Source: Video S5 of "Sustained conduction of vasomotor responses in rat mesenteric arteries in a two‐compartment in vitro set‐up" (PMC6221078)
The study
The authors built a modified pressure myograph in which a septum divides the bath halfway along a cannulated, pressurised (60 mm Hg) second- or third-order mesenteric artery from a male Wistar rat. Each half is superfused separately, so a drug can be given to one half ("local") for minutes while the other half ("remote") does not receive it. They ask whether diameter changes pass along the vessel.

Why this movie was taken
It follows one artery over time in the acetylcholine test. In this protocol phenylephrine (a constrictor, 1 µmol/L) is first given in both compartments, then acetylcholine (a dilator, 1 µmol/L) is added in the local compartment only. Printed labels name the drugs present. Transmitted-light greyscale, no fluorescent marker. Local compartment left, septum (dark band) in the middle, remote compartment right. Scale bar 300 µm; no clock is printed and the frame interval is not stated.

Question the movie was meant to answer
How does vessel diameter change over time in each compartment as the drugs are applied, and does local acetylcholine affect the remote half?

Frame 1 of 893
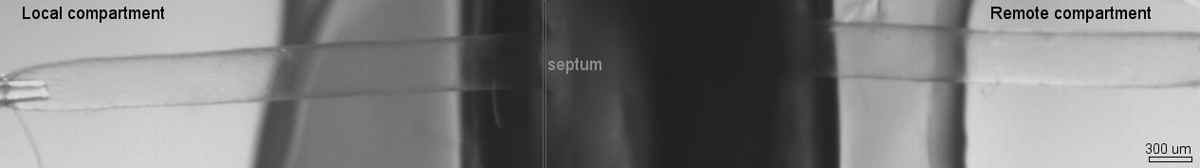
This is one resistance-sized mesenteric artery, tied onto a glass cannula at its local end and running unbroken through the septum into the remote bath. Its wall is a tube of endothelial cells lying along the vessel axis, wrapped by circumferential smooth muscle whose contraction sets the diameter. Phenylephrine will act on smooth muscle α1-adrenoceptors, raising calcium and narrowing the lumen. Acetylcholine acts on endothelial muscarinic receptors; in rat mesenteric arteries its relaxation is known to need both nitric oxide and endothelial calcium-activated potassium channels, which hyperpolarise the endothelium (PMC4081117). Gap junctions can carry that hyperpolarisation into smooth muscle and from one endothelial cell to the next, so the test is whether a dilator given to one half relaxes muscle that never meets it.

For now the artery appears relaxed. No drug label is printed, and both halves are wide and similar, with an outer diameter of roughly 380–400 µm by the scale bar, smooth, nearly parallel walls and no local constrictions. The muscle therefore probably holds little tone against the 60 mm Hg, which is common in isolated rat mesenteric arteries, though a single frame cannot show how close this is to maximal diameter. The septum hides the middle segment, so any spread must be judged from the visible stretches on either side.

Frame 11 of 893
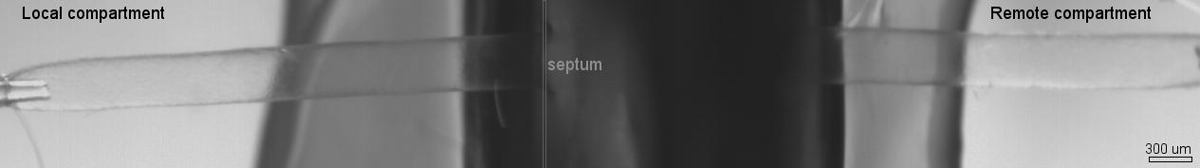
The artery stays relaxed in both halves, and the smooth muscle shows no contraction. The local segment keeps its width and smooth outline from cannula to septum. In the remote segment both walls shift sideways together, so the lumen between them stays about as wide as before; active narrowing would bring the two walls toward each other. The septum edge on the remote side also moves while the local half stays still, so this is probably a repositioning or refocusing of the remote view rather than a vasomotor response.

With no drug label printed yet, this still looks like a pre-drug baseline. The steady diameter shows no spontaneous constriction waves (vasomotion) over these frames and fits the earlier reading of little resting tone. Because the remote view can move on its own, later responses there should be judged from wall-to-wall distance, not from the position of either wall.

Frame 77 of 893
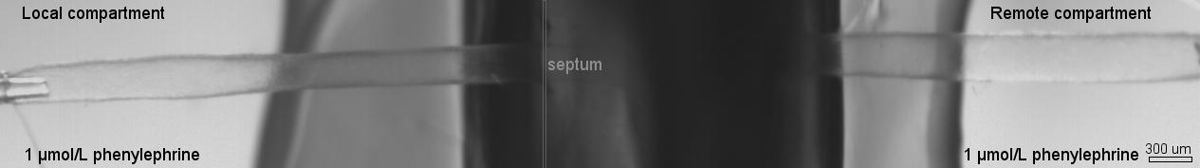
Phenylephrine is now contracting the smooth muscle in both halves, and the artery is building the tone that acetylcholine will later have to reverse. The diameter barely changes when the drug label first appears; the walls then draw toward each other on both sides of the septum, so this is true constriction, unlike the earlier sideways shift. The delay probably combines bath exchange and diffusion to the muscle with α1-receptor signalling: calcium rises, myosin light chain is phosphorylated, and circumferential cells shorten against 60 mm Hg.

The contraction starts beside the septum in both halves and reaches the stretches farther out later. The local segment nearer the septum has narrowed most, from about 390 to 260–285 µm, while the stretch nearer the cannula is still about 300–315 µm. The remote half has narrowed by about a fifth beside the septum but only about a tenth farther out. Drug arriving first near the septum would explain this order on both sides better than muscle damaged at the local tie; in companion movies from this set-up, local muscle nearest the septum also contracts first, to phenylephrine or to high potassium. Because both halves received the drug, their shared narrowing says nothing about conduction, and it shows no plateau yet.

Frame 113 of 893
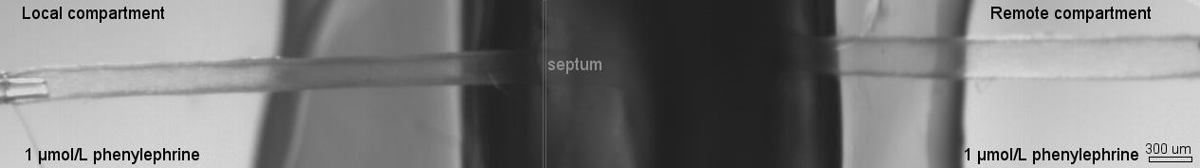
Phenylephrine is still deepening the contraction, and the local half is now contracting as a unit. The stretch nearer the cannula, which lagged before, closes from about 300–315 to 230 µm and matches the 220–230 µm beside the septum, so the taper disappears. Muscle near the tie is therefore fully contractile, which argues against damage there. Later arrival of drug is more likely than slower recruitment; contraction spreading from cell to cell is possible but cannot be separated out here, since the whole half is bathed in drug.

The remote segment also narrows, by roughly another 10–15%, with both walls moving inward, to about 275 µm beside the septum and 300–310 µm farther out, so it stays wider than the local half. Slower exchange or lower sensitivity could explain that. Narrowing slows toward the end in both halves, as expected when active muscle stress nears balance with 60 mm Hg, though a plateau is not yet established. No acetylcholine is present yet.

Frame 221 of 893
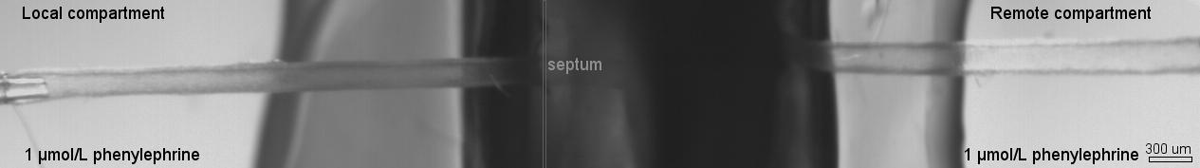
Phenylephrine tone is now catching up in the remote half, while the local half reaches its plateau. The remote segment narrows by about a fifth to a quarter, from roughly 275 to 212 µm beside the septum and from about 310 to 230–245 µm farther out. Most of this comes early, but the walls are still drawing together at the end. The remote view jumps a little, but the wall-to-wall distance falls, so this is real contraction. The local half loses another 10–15%, settling near 180–205 µm well before the interval ends.

Because the remote diameter is approaching the local one, slower drug exchange or slower muscle recruitment now explains the remote lag better than the lower sensitivity I suggested. The remote wall edges also look thicker, as expected when an incompressible wall closes around a smaller lumen, although focus could contribute.

Sustained α1-adrenergic contraction, probably supported by calcium entry and calcium sensitisation, now balances 60 mm Hg in the local half and nearly does so in the remote half. Both halves therefore hold tone that a dilator could reverse, and neither shows obvious vasomotion or spontaneous relaxation.

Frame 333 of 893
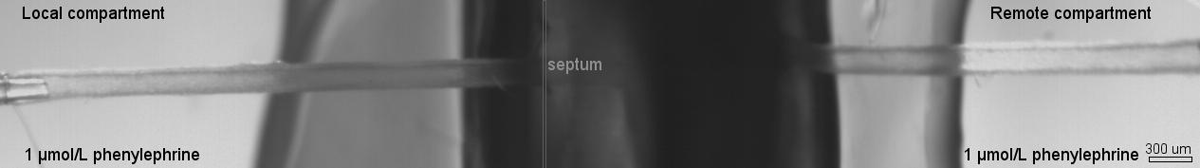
The remote smooth muscle is still contracting to phenylephrine, while the local half holds steady tone. The remote walls move gradually toward each other along the whole visible length, taking the segment from about 212–228 to 200–207 µm beside the septum and from 230–245 to about 205–217 µm farther out. The narrowing is much slower than before but has not stopped. The local half stays at about 180–205 µm with no further loss, so the two halves now have nearly matching calibres.

This slow creep is probably the late phase of α1-adrenergic contraction: calcium sensitisation keeps myosin phosphorylated, and shortening cells gain leverage because wall tension falls as radius falls at constant pressure. Slower drug exchange in the remote bath could also contribute.

Neither half shows vasomotion or fading of tone. Only phenylephrine is labelled on both sides, so both halves hold a preconstriction of roughly half the starting outer diameter, giving acetylcholine ample tone to reverse.

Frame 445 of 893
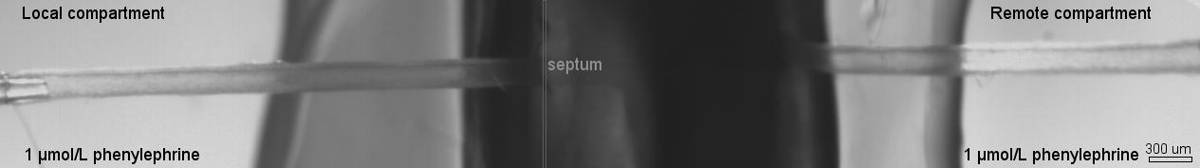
Phenylephrine tone is steady in the local half, while the remote smooth muscle is still contracting very slowly. The local half holds at about 180–205 µm from cannula to septum. The remote walls close by only another 4–12 µm, reaching about 195–200 µm beside the septum and 195–205 µm farther out. Small jumps move both walls and the septum edge together, so they are not vasomotor; the remaining creep is in the distance between the walls.

The active force of the circumferential muscle therefore balances 60 mm Hg locally and has almost done so remotely. Holding this tone probably depends on continued α1-receptor signalling, with calcium entry and calcium sensitisation keeping enough myosin phosphorylated. The lack of fading argues against marked receptor desensitisation or muscle fatigue on this time scale, and neither half shows obvious vasomotion.

Acetylcholine is not yet labelled. With diameter flat on the local side and drifting slightly downward on the remote side, a later widening of the remote half would be hard to explain as spontaneous loss of tone.

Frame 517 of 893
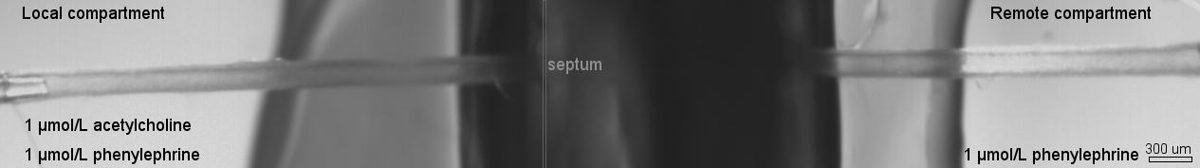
The artery still holds its phenylephrine tone in both halves, even though acetylcholine is now labelled in the local compartment. The local walls stay about 175–205 µm apart before and after the label appears. Late in the interval both walls and the surrounding chamber edges shift and soften in focus, so this is movement of the view or preparation, not relaxation. The remote segment, still labelled with phenylephrine alone, stays near 190–200 µm and, if anything, is a few micrometres narrower than before.

A lag is expected here. Acetylcholine has to replace the bath fluid and then, arriving from outside, cross the adventitia and muscle to reach muscarinic receptors on the endothelium. Only then can endothelial calcium rise and trigger nitric oxide release and hyperpolarisation. Phenylephrine showed a similar delay after its label, which supports slow exchange, so the absence of dilation does not yet point to a failing endothelium. It also says nothing yet about conduction to the remote half.

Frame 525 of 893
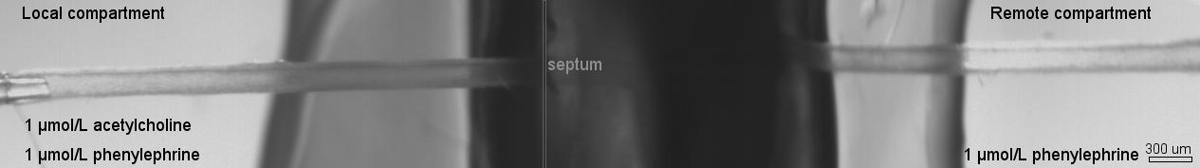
The artery still holds its phenylephrine tone in both halves, and no clear acetylcholine dilation has begun. The local walls remain about 180–205 µm apart beyond the cannula. They soften briefly and then sharpen again while the surrounding chamber edges shift, so the preparation or focus moved and the muscle did not measurably relax; any change by the last frame is within a few micrometres. The remote segment also moves slightly with its septum edge but keeps its calibre near 190–200 µm.

Only a few frames have passed, so this adds little beyond extending the lag after the label. Acetylcholine is probably still building up in the bath and crossing the wall to the endothelium, or the endothelial signal is not yet strong enough to lower smooth muscle calcium and force. The frames cannot separate these, and with no local response there is still no test of conduction to the remote half.

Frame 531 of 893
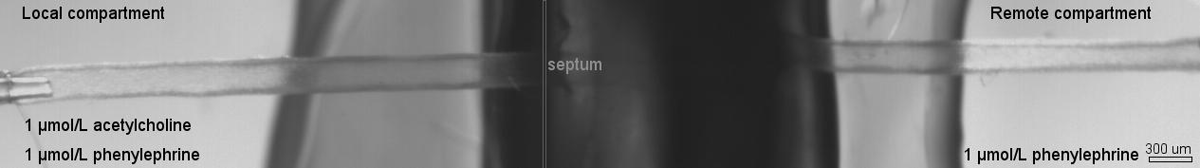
The artery is beginning to dilate to acetylcholine. Local smooth muscle relaxes along its whole visible length, with diameter rising from about 185–205 to 240–257 µm. The walls move apart, unlike the earlier shifts of the view.

The remote segment, labelled with phenylephrine alone, also widens, but only toward the septum. Within about half a millimetre of the septum edge its walls separate from roughly 190–195 to 230–235 µm; the gain falls to about 20 µm a little over a millimetre out and to almost nothing near 2 mm, where the muscle stays constricted. The septum-side widening starts together with the local dilation, with no delay at this sampling.

This near-synchrony after a long lag, with a response that shrinks with distance, suggests that endothelial hyperpolarisation, once triggered locally, passes through gap junctions beneath the septum and into remote muscle, closing voltage-gated calcium channels. Nitric oxide probably contributes locally, but its short diffusion range makes it a poor carrier across the septum. Acetylcholine leaking past the septum would also act first on the nearest muscle, so it cannot be excluded; a pressure change shared along the vessel fits less well, because distant muscle does not widen.

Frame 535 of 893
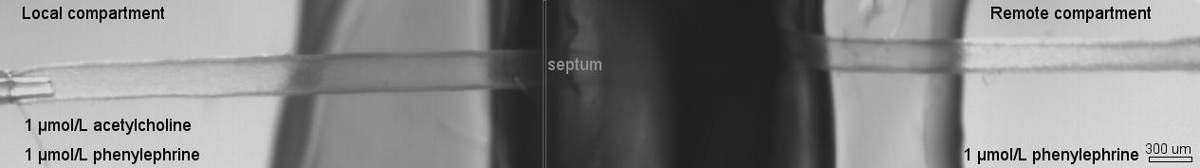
The local smooth muscle keeps relaxing to acetylcholine, while the remote half nearly holds its smaller, septum-side dilation. Local walls move farther apart between cannula and septum, from about 240–257 to roughly 265–282 µm, so around 40% of the phenylephrine narrowing is now reversed. Beside the septum the remote segment gains only a few micrometres, reaching about 240 µm; the farther stretch is still near 200 µm and clearly constricted.

Local endothelium probably supplies both nitric oxide and hyperpolarisation, lowering muscle calcium and promoting myosin dephosphorylation. Remote muscle would receive only what passes along the wall, opposed by ongoing phenylephrine, which could explain its smaller response and its decline with distance. Its persistence above the preconstricted diameter makes a brief view artefact unlikely. The unequal progress argues further against a shared pressure change as the sole cause, but a low level of acetylcholine leaking across could also give a weaker remote effect near the septum.

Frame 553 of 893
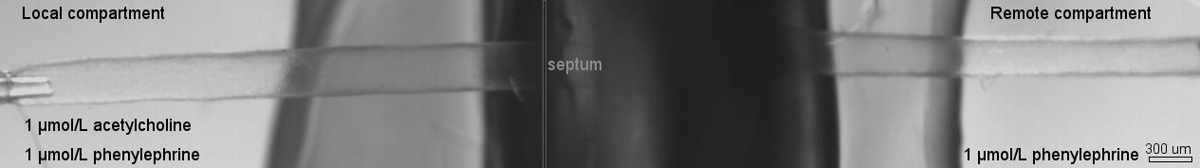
The remote smooth muscle is now relaxing strongly, although its bath is labelled with phenylephrine alone. Beside the septum its walls separate steadily from about 240 to 300–315 µm. The farther stretch, about 2 mm out, stays almost closed for roughly the first half of the interval and then widens quickly from about 200–210 to 265 µm. The local half goes from about 265–282 to 335–350 µm, faster at first. The lack of response I described in distant remote muscle was therefore largely a lag rather than a fixed limit.

Dilation thus advances outward from the septum, and the stretch beside the septum is still the wider. That order fits hyperpolarisation spreading through endothelial gap junctions and lowering muscle calcium, but acetylcholine leaking past the septum could do the same. Electrical spread over millimetres is usually rapid (PMC8861442), so the delay farther out probably means that the signal there only later became strong enough to overcome phenylephrine, or that force was lost slowly. More than half of the constriction beside the septum and about a third of it farther out is now reversed, so substantial relaxation reaches muscle still exposed to phenylephrine.

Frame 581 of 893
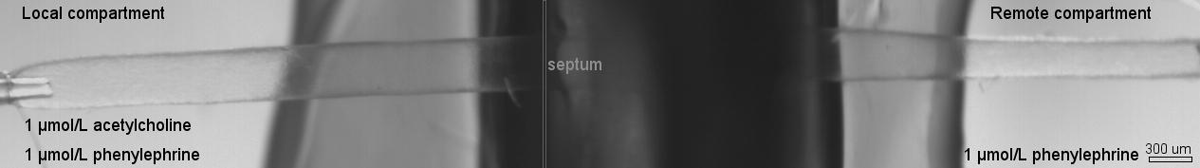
Acetylcholine has now reversed essentially all of the local phenylephrine tone, while the remote half splits: muscle beside the septum keeps relaxing, and muscle farther out peaks and begins to contract again. The local artery widens from about 335–350 to 385–393 µm, its relaxed starting calibre. At the septum edge the remote segment widens from about 315 to 380 µm, nearly its starting size. The farther stretch reaches about 295 µm around the middle of the interval, roughly half of its constriction reversed, and then both of its walls draw inward to about 275 µm.

Slowing near the starting calibre is expected in the local half as active tone runs out and stiff wall collagen takes up more of the 60 mm Hg load. Remote muscle, still labelled with phenylephrine, has lost about nine-tenths of its constriction at the septum edge, so whatever crosses the septum there almost fully offsets α1-adrenergic drive.

The distant reversal is real, because the two walls converge while the septum side still widens. Probably the hyperpolarisation reaching distant muscle has passed its peak and falls first below what is needed where it is weakest. A pulse of leaked acetylcholine that is already washing out of the farther bath could also explain this.

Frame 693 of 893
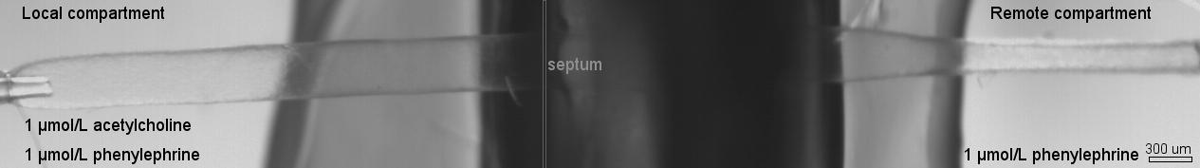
The remote smooth muscle is regaining phenylephrine tone from its far end toward the septum. The farther stretch narrows from about 275 to 205–215 µm, close to its preconstricted calibre, with most of this in the first half of the interval. About 0.7 mm from the septum edge the artery narrows later, from about 320 to 270 µm. At the septum edge it stays fully open, at roughly 380–395 µm, and even widens slightly before easing back. The walls converge into a taper about a millimetre long that was absent at baseline. The local half stays at about 390–403 µm, with no sign that acetylcholine is losing its effect there; it is now slightly wider than at the start, so a little resting tone may have been present.

Dilation therefore fades with distance, and its outer limit is moving toward the septum. Probably the endothelial hyperpolarisation has weakened from its initial peak, so current leaking away along the gap-junction-coupled wall no longer holds distant muscle relaxed against α1 drive, while nitric oxide helps sustain the local half. In mouse mesenteric arteries, conducted dilation likewise decays with distance and does not need nitric oxide (PMC5906692). A fading pulse of leaked acetylcholine could also produce this, but a shared pressure change fits poorly, since neighbouring segments behave differently.

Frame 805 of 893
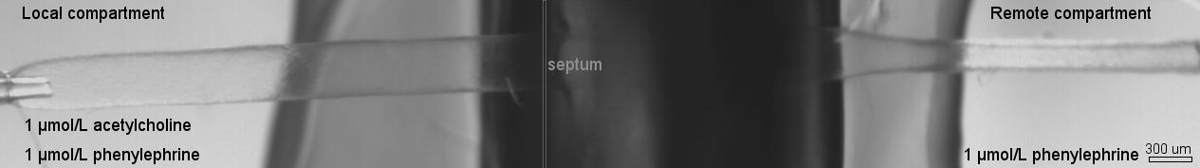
The remote smooth muscle keeps regaining phenylephrine tone, and the zone of relaxation retreats further toward the local half. Local muscle stays dilated at about 395–404 µm, so acetylcholine still holds off α1-adrenergic constriction there with no visible fade. The farthest stretch barely changes, ending near 196–207 µm, within about 10 µm of its preconstricted calibre. The main narrowing has moved inward: about a quarter of a millimetre from the septum edge the artery closes from about 357 to 281 µm, and half a millimetre out from about 306 to 245 µm. Even at the septum edge it has begun to narrow, from about 390 to 345 µm.

The artery is therefore not settling into a fixed gradient. A waning endothelial hyperpolarisation, decaying along the gap-junction-coupled wall, would probably give this inward march, because each stretch reconstricts when the signal reaching it falls below what phenylephrine demands. Slow washout of leaked acetylcholine, lingering longest near the septum, remains possible.

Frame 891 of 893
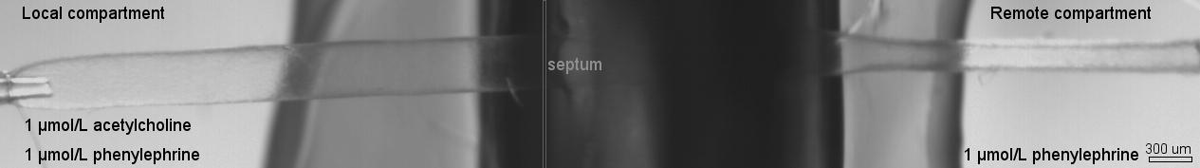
The remote muscle nearest the septum is now regaining phenylephrine tone, so the conducted-looking dilation keeps retreating toward the local half. At the septum edge, both walls draw gradually inward, from about 345 to 295 µm, and a quarter of a millimetre out from about 281 to 243 µm; the taper becomes shorter and shallower. The farther stretch barely changes at about 195–207 µm, having already regained nearly all of its preconstriction. Local muscle stays at about 395–403 µm.

Probably the local endothelial hyperpolarisation is waning, so less current reaches remote muscle and the distance it can hold open shrinks. Nitric oxide could sustain the local half without carrying far. The movie thus shows local acetylcholine with a strong but transient remote dilation that lasts longest near the septum. In a companion movie of this set-up, local phenylephrine alone halves the local diameter but narrows the remote half by only a few percent, so gross mixing across the septum is unlikely. Acetylcholine works at much lower concentrations, however, with half-maximal relaxation near 40 nmol/L in rat mesenteric arteries (PMC4081117), so a few percent of leakage could still matter. Without voltage, dye or gap-junction-block controls, the movie cannot separate conduction from slowly clearing leakage.

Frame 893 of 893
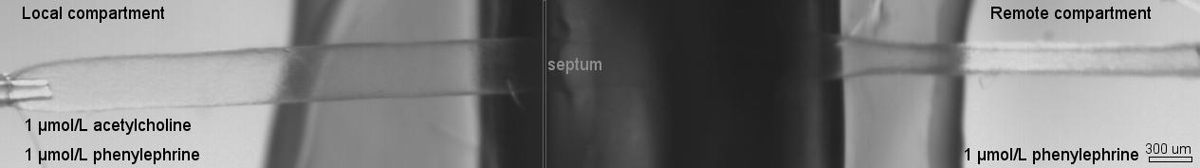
The artery does not visibly change its tone over these last two frames. Local smooth muscle stays relaxed at about 395–403 µm under acetylcholine plus phenylephrine. The remote segment keeps its taper, from roughly 295 µm near the septum edge to about 195–207 µm farther out. Both remote walls shift slightly in the same direction, along with the chamber edge, so the view moved and the muscle did not contract.

The movie therefore ends with α1-adrenergic tone almost fully restored in distant remote muscle but still partly opposed beside the septum, probably by a weakened hyperpolarising signal from local endothelium, with residual acetylcholine leakage still possible. My description of the remote dilation as transient is secure only for the farther stretch: muscle at the septum edge has reconstricted only partly, and the recording stops before showing whether it would level off or close fully.

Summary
Smooth muscle tone sets this artery's diameter against 60 mm Hg, and the endothelium can release that tone. With no printed clock, times are frame numbers, and diameters are outer diameters. The relaxed artery began at about 380–400 µm in both halves (frames 1–11). Phenylephrine, labelled from frame 31, contracted the muscle beside the septum first on both sides; the local half reached its plateau of about 180–205 µm by about frame 180, while the remote half was still creeping down to 190–200 µm at frame 501.

Acetylcholine was labelled locally from frame 501. The local half and the remote stretch beside the septum began to dilate together around frame 527; remote muscle about 2 mm out followed around frame 545. By frame 581 the local half was back at its starting calibre, where it stayed. Dilation was almost complete at the remote septum edge, but farther out it peaked at only about 295 µm (about frame 563) and then reversed. Reconstriction moved toward the septum: the far stretch was half reconstricted by about frame 605, the stretch 0.7 mm from the septum edge by about 697, and the septum edge only partly by the end (frames 805–893). Endothelial hyperpolarisation spreading through gap junctions and later weakening probably explains this, but no electrical signal was recorded.

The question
The movie answers the diameter question clearly and the conduction question partly. Phenylephrine roughly halved the diameter in both compartments (frames 1, 221, 445). After local acetylcholine, the local half dilated fully and stayed dilated (frames 527–893). The remote half, labelled with phenylephrine alone, also dilated (frames 527–581), although it had been narrowing slightly beforehand: almost fully beside the septum and by about half farther out. Its dilation then faded, first far from the septum (from about frame 565) and later beside it. Local acetylcholine was therefore followed by a large remote effect that weakened with distance and was not fully maintained. In a companion movie of this set-up, local phenylephrine alone halved the local half but narrowed the remote half by only a few percent, so the baths do not mix grossly and constriction does not spread in the same way. Acetylcholine is half-maximal near 40 nmol/L in rat mesenteric arteries (PMC4081117), so a leak of a few percent could still relax remote muscle; one artery without a dye, voltage or gap-junction control cannot exclude that.

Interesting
1. The remote dilation retreats toward the septum, from about 2 mm out to the septum edge, while the local half stays open. A conducted hyperpolarisation may wane while nitric oxide sustains local relaxation; in mouse mesenteric arteries conducted dilation decays with distance and does not need nitric oxide (PMC5906692). I am confident of the pattern but only moderately of the cause. Membrane potential could be recorded at several remote distances, with nitric oxide synthase or endothelial SK/IK potassium channels blocked locally, and a dye added to the local bath to check for leakage.

2. Local muscle and remote muscle beside the septum begin dilating together, yet muscle about 2 mm out starts later. The signal may cross quickly but need to grow before it overcomes phenylephrine at a distance, or a leak may be spreading outward. I am confident of the order, though not of the absolute delay, because the frame interval is unknown. Timed recording of endothelial calcium, voltage and diameter along both sides, before and after endothelial removal beneath the septum, would test this.

3. Phenylephrine begins to act at about the same time on both sides, next to the septum first, but the local half reaches its plateau far sooner. Local muscle also contracts from the septum side first in companion movies with phenylephrine or high potassium, so the route of drug delivery is the likeliest reason for the order; slower exchange or recruitment in the remote half could explain its long creep, and here confidence is low. Swapping the superfusion lines and measuring washout with a dye would separate these.

